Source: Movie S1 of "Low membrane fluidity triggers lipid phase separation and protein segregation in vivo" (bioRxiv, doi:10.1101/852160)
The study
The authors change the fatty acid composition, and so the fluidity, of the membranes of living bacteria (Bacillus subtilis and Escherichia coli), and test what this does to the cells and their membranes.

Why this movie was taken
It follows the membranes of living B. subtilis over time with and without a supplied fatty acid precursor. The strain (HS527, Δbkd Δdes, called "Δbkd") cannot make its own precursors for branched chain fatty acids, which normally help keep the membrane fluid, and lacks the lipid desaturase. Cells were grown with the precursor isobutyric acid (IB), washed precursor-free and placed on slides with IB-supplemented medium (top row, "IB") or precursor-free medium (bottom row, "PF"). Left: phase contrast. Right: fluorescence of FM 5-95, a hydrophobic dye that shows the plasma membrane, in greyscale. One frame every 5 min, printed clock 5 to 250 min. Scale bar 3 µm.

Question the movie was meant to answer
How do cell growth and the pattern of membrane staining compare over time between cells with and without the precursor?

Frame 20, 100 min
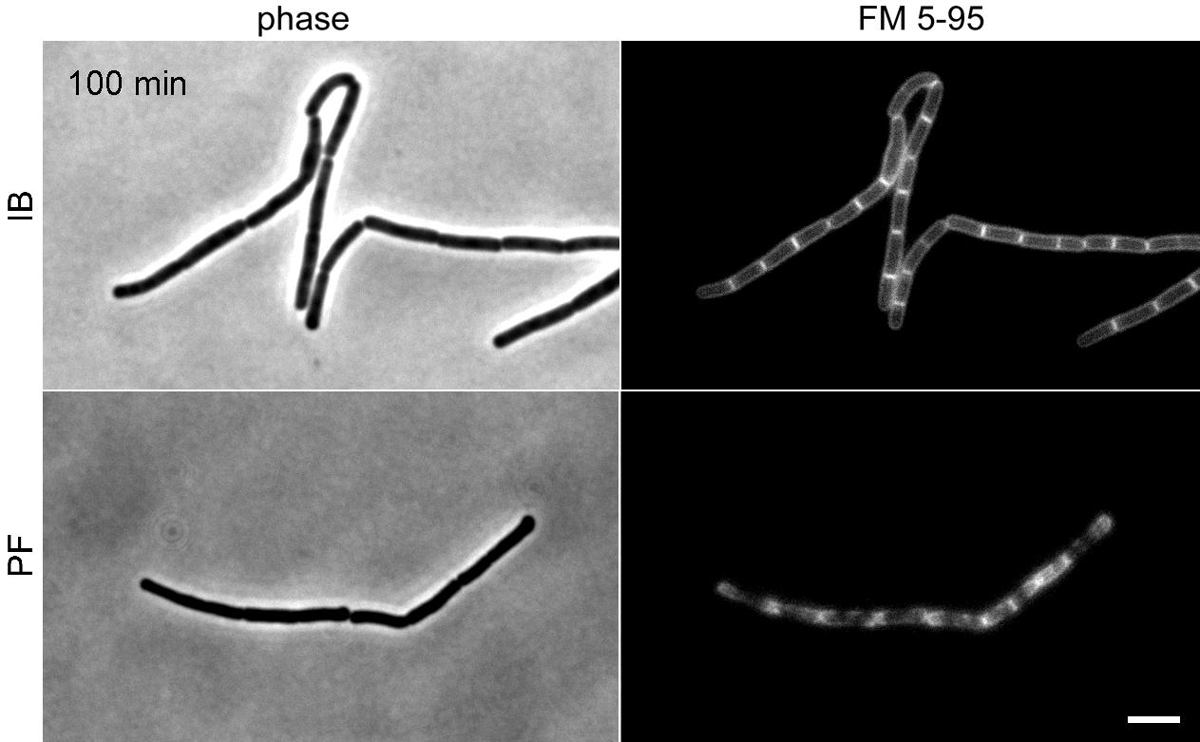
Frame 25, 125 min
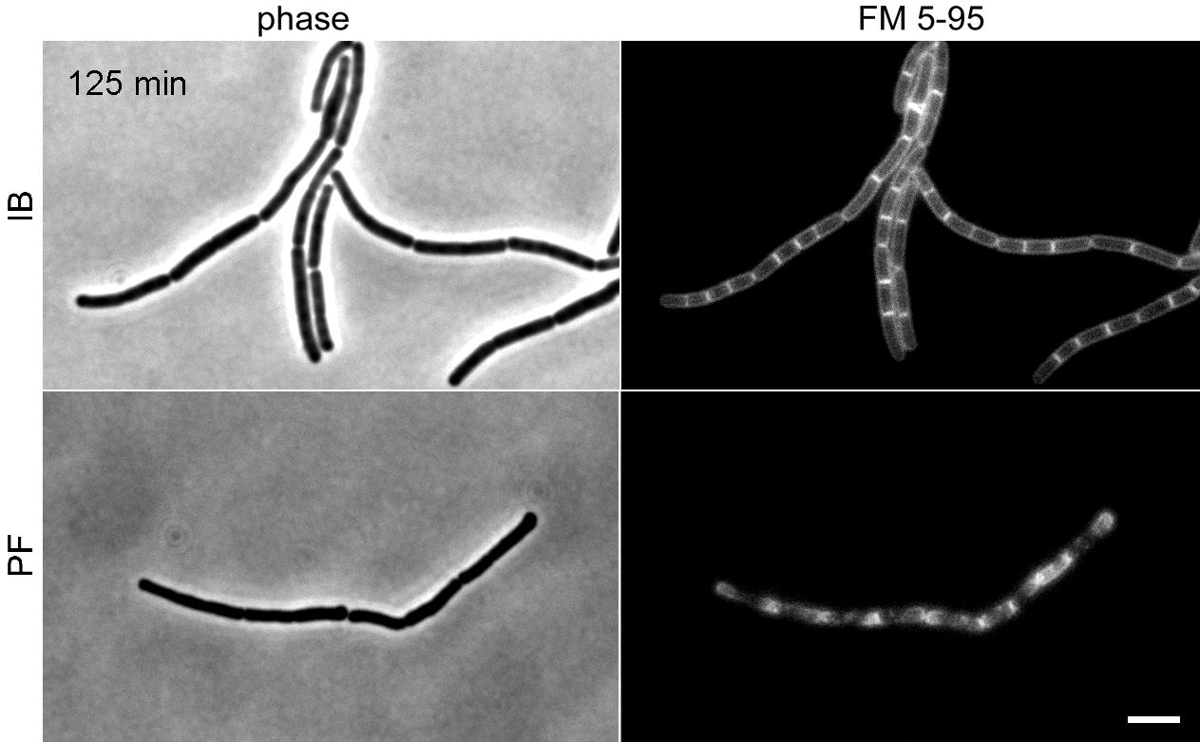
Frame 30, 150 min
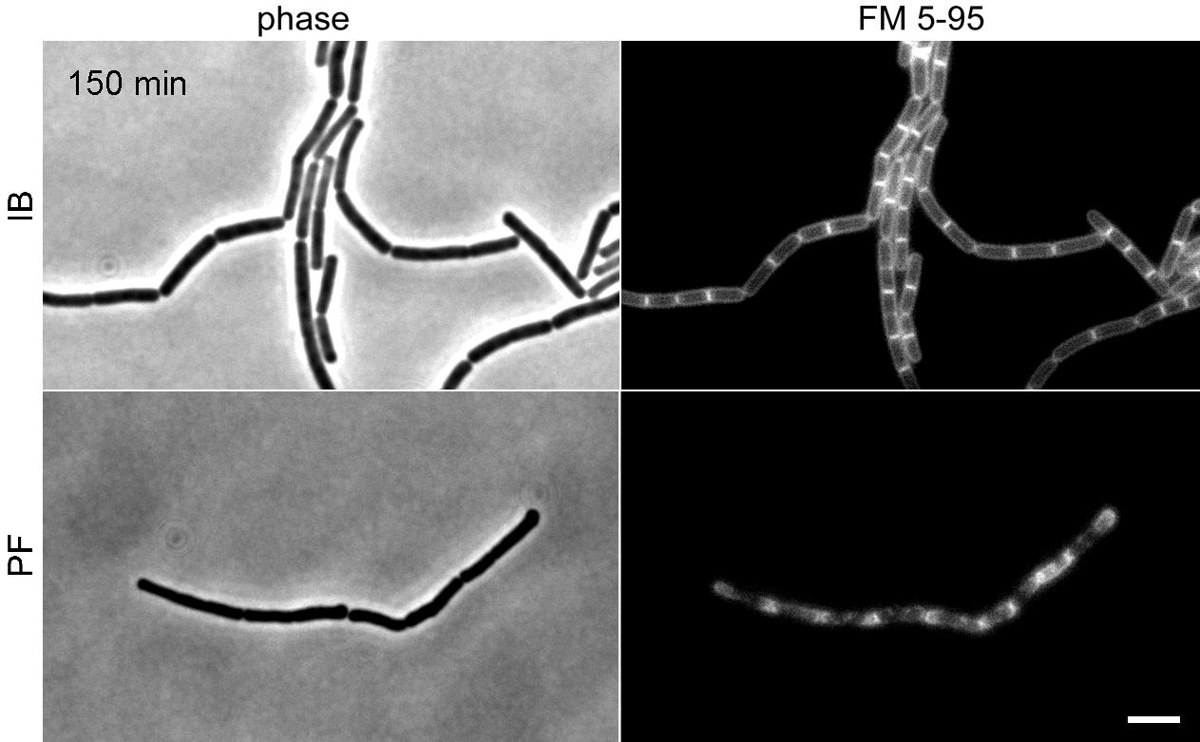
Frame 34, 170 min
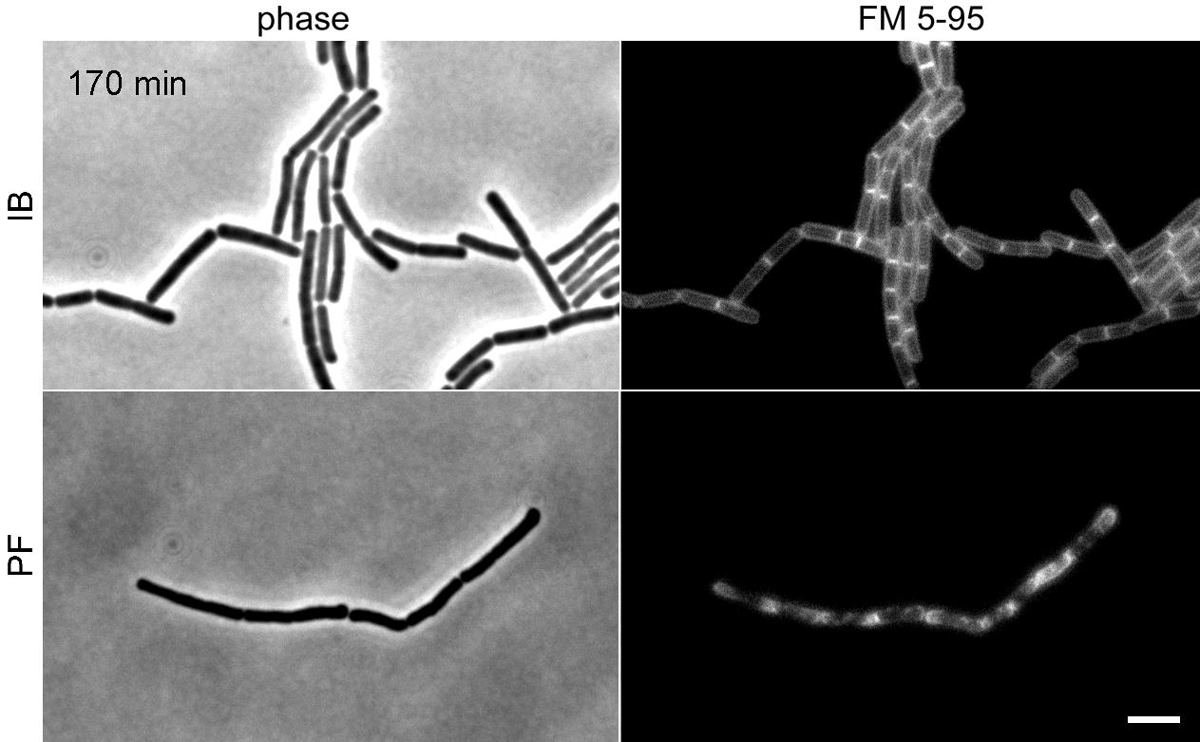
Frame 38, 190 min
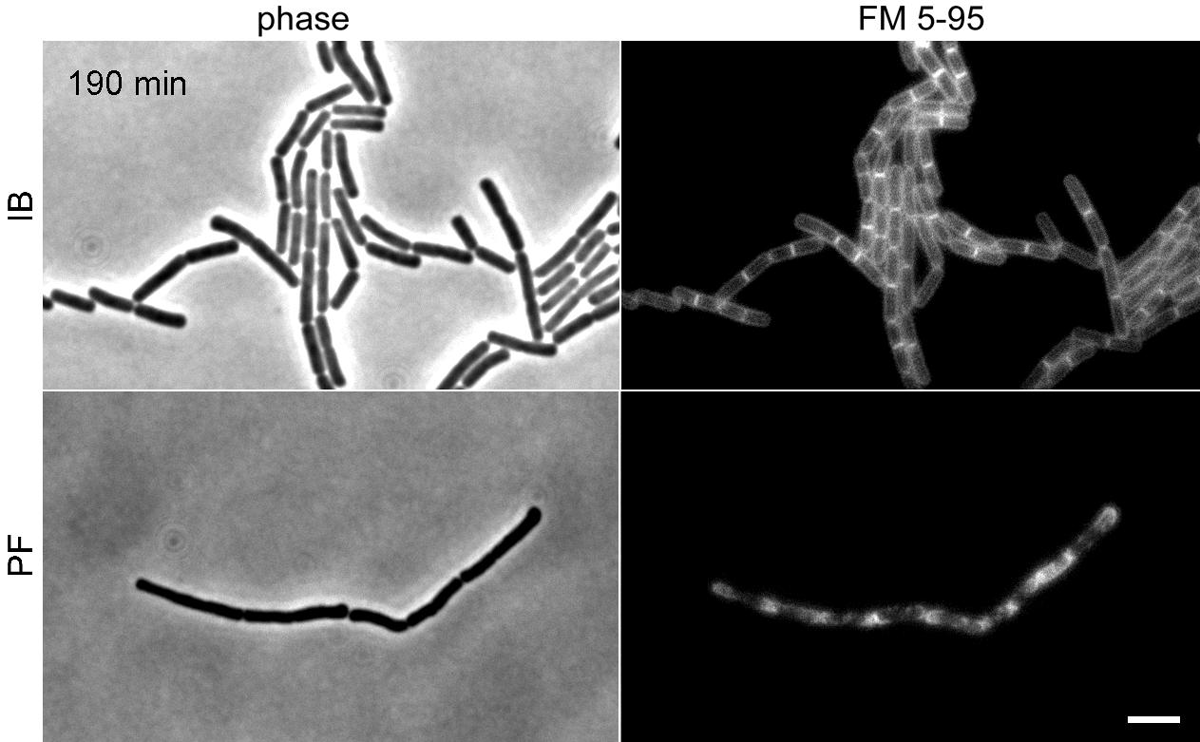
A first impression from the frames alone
Arrested compartments shrink in sudden, separate steps without bursting. Seen: compartments narrow by about 4–8% at about 105, 155, 165, 195 and 225–230 min, each within one or two frames, while neighbours keep their width and the cells remain phase-dark. The events recorded lie in the interior, with none noted in the terminal cells. Inference: each sealed compartment probably crosses its own failure threshold, losing turgor or leaking small solutes while keeping most macromolecules. This gives a possible single-cell time of failure long after arrest, which bulk measurements would blur.

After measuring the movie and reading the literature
Starved bacteria shrink suddenly, one after another
In one chain of bacteria running out of the fats that keep their membranes fluid, single cells or joined neighbours shrank suddenly at nine different times over about three hours, without bursting, and in four of the nine events growth there stopped at the same moment.

First the limits. There is one precursor-free chain. The tests that would show cause (osmotic upshock, potential dye, dead-cell dye) cannot be run on this movie, and the claim that a step is the moment of growth arrest holds in only 4 of 9 events.

Bacillus subtilis deprived of the precursor for branched chain fatty acids stops growing. I straightened the chain in every frame and measured its width along the axis. All five steps reported by the first reader are there, at 105, 155, 165, 195 and 225 min: a compartment narrows by 3-9% within five to ten minutes, six to thirteen times its own scatter. Each change ends at septal constrictions and other frames are quiet. C and D also shorten by 10% and 7%, so roughly a fifth of their volume goes. In C, D, F and G the contours at three brightness levels move together, which speaks for real shrinkage; the 225 min step of E may include loss of contents. Fed cells show no step as large as those of C, D and F, but in a rougher later measurement their noise reaches the size of G and E.

Four earlier steps, at 35, 55, 75 and 80 min, lay outside the reader's window and include both chain ends. So the steps are not restricted to interior cells, nor generally 'long after arrest'. In A+B, H+I, E and C growth falls at the step, for example from 6.0±0.5 to 0.3±0.2% per 5 min in A+B, while other compartments keep growing. Against this, the segment that stepped at 35 min grew on, D and E's second step came after growth had stopped, F+G had already slowed, and G cannot be separated from F.

The likeliest cause is partial turgor loss through leaking or unpumped ions, confined by the septa. That is inferred. It agrees with the paper's finding, in other cells, of depolarisation with little Sytox entry and wide single-cell spread. Dye and light damage could help set the timing.

The paper does not describe shrinkage; Fig. 5A shows this chain at four times only, and Figs 3, 4, S1, S3 and S5 have no single-cell time course. Abrupt shrinkage with growth halt is known in E. coli under antimicrobial peptides. What is left as new is seeing it under fatty acid starvation, without an added pore former, compartment by compartment. Many chains, with potential dye, cytoplasmic GFP, upshock and low-light controls, would decide whether bulk 'gradual' arrest hides such events.

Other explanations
1) Focus, drift or display change: neighbours in the same frame hold width and blocks end at septa. <3%; somewhat higher for G alone.
2) Lost contrast from leaking contents rather than shrinkage: against, shortening and parallel contours in C, D, F, G; likely a part of E at 225 min. About 10%.
3) Daughter separation releasing tension: explains gaps, not narrowing of a whole compartment. About 4%.
4) Dye and light damage setting the time of failure: the IB row was imaged alike and grows to 250 min, but stiff membranes may be more sensitive; needs a no-dye or low-light PF chain, not available. About 25% as contributor.
5) Wall failure or autolysis: no bulge, burst or ghost. About 3%.
6) Chain-wide slowing that merely coincides with steps (rival of the growth-stop claim): against, C+D grew 88→107 px after A+B stopped, and F+G grew 3.1%/5 min after E stopped; for, D, F and G slowed before their steps. About 40%.

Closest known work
Nearest by event: PMC5509375 (opened, passages): LL-37 on single E. coli, growth slows or halts abruptly and permeabilisation brings moderate shrinkage 'presumably due to loss of osmolytes', at different times per cell. PMC13420454 (opened, passages): class I peptides, abrupt growth arrest with abrupt shrinkage. PMC8880245 (opened, passages): table of peptides giving growth halt or shrinkage. Same: abrupt asynchronous single-cell shrinkage with growth halt. Left as new: no peptide or pore former is added; trigger is lack of fluidity-promoting fatty acids, in B. subtilis, with septa confining each event.
Nearest by system: PMC8886542 (opened by search words), the published version; reports arrest, domains, depolarisation, not steps.
Not opened, abstract only: PMC5343580 (cWFW, low fluidity, domains, autolysis), PMC11317493 (depolarisation kills dormant B. subtilis).
No match found for fatty acid starvation, in open titles and abstracts only.

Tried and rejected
Early kymographs misaligned frames before 16; redone in normalised coordinates. Septum s340 merged with s369, so F and G lengths are pooled. The tracker for 410-end gave 8.7→0.9%/5 min in a check, but that septum is barely visible before frame 12; replaced by the 369-end segment (2.6→0.6). The FM-based track of s299 followed another bright ridge and disagrees with the width-based one; not used, so the pre-step growth of E rests on the width track alone. IB left-arm rows for frames 1-7 in a check caught the clock label and are void. FM jumps accompany steps at frames 7, 21 and 39 but not 31, 33 or 45, and FM flickers: no general dye step claimed. 'Only interior cells step' rejected. My first draft said growth ends at most steps: withdrawn, it is 4 of 9.

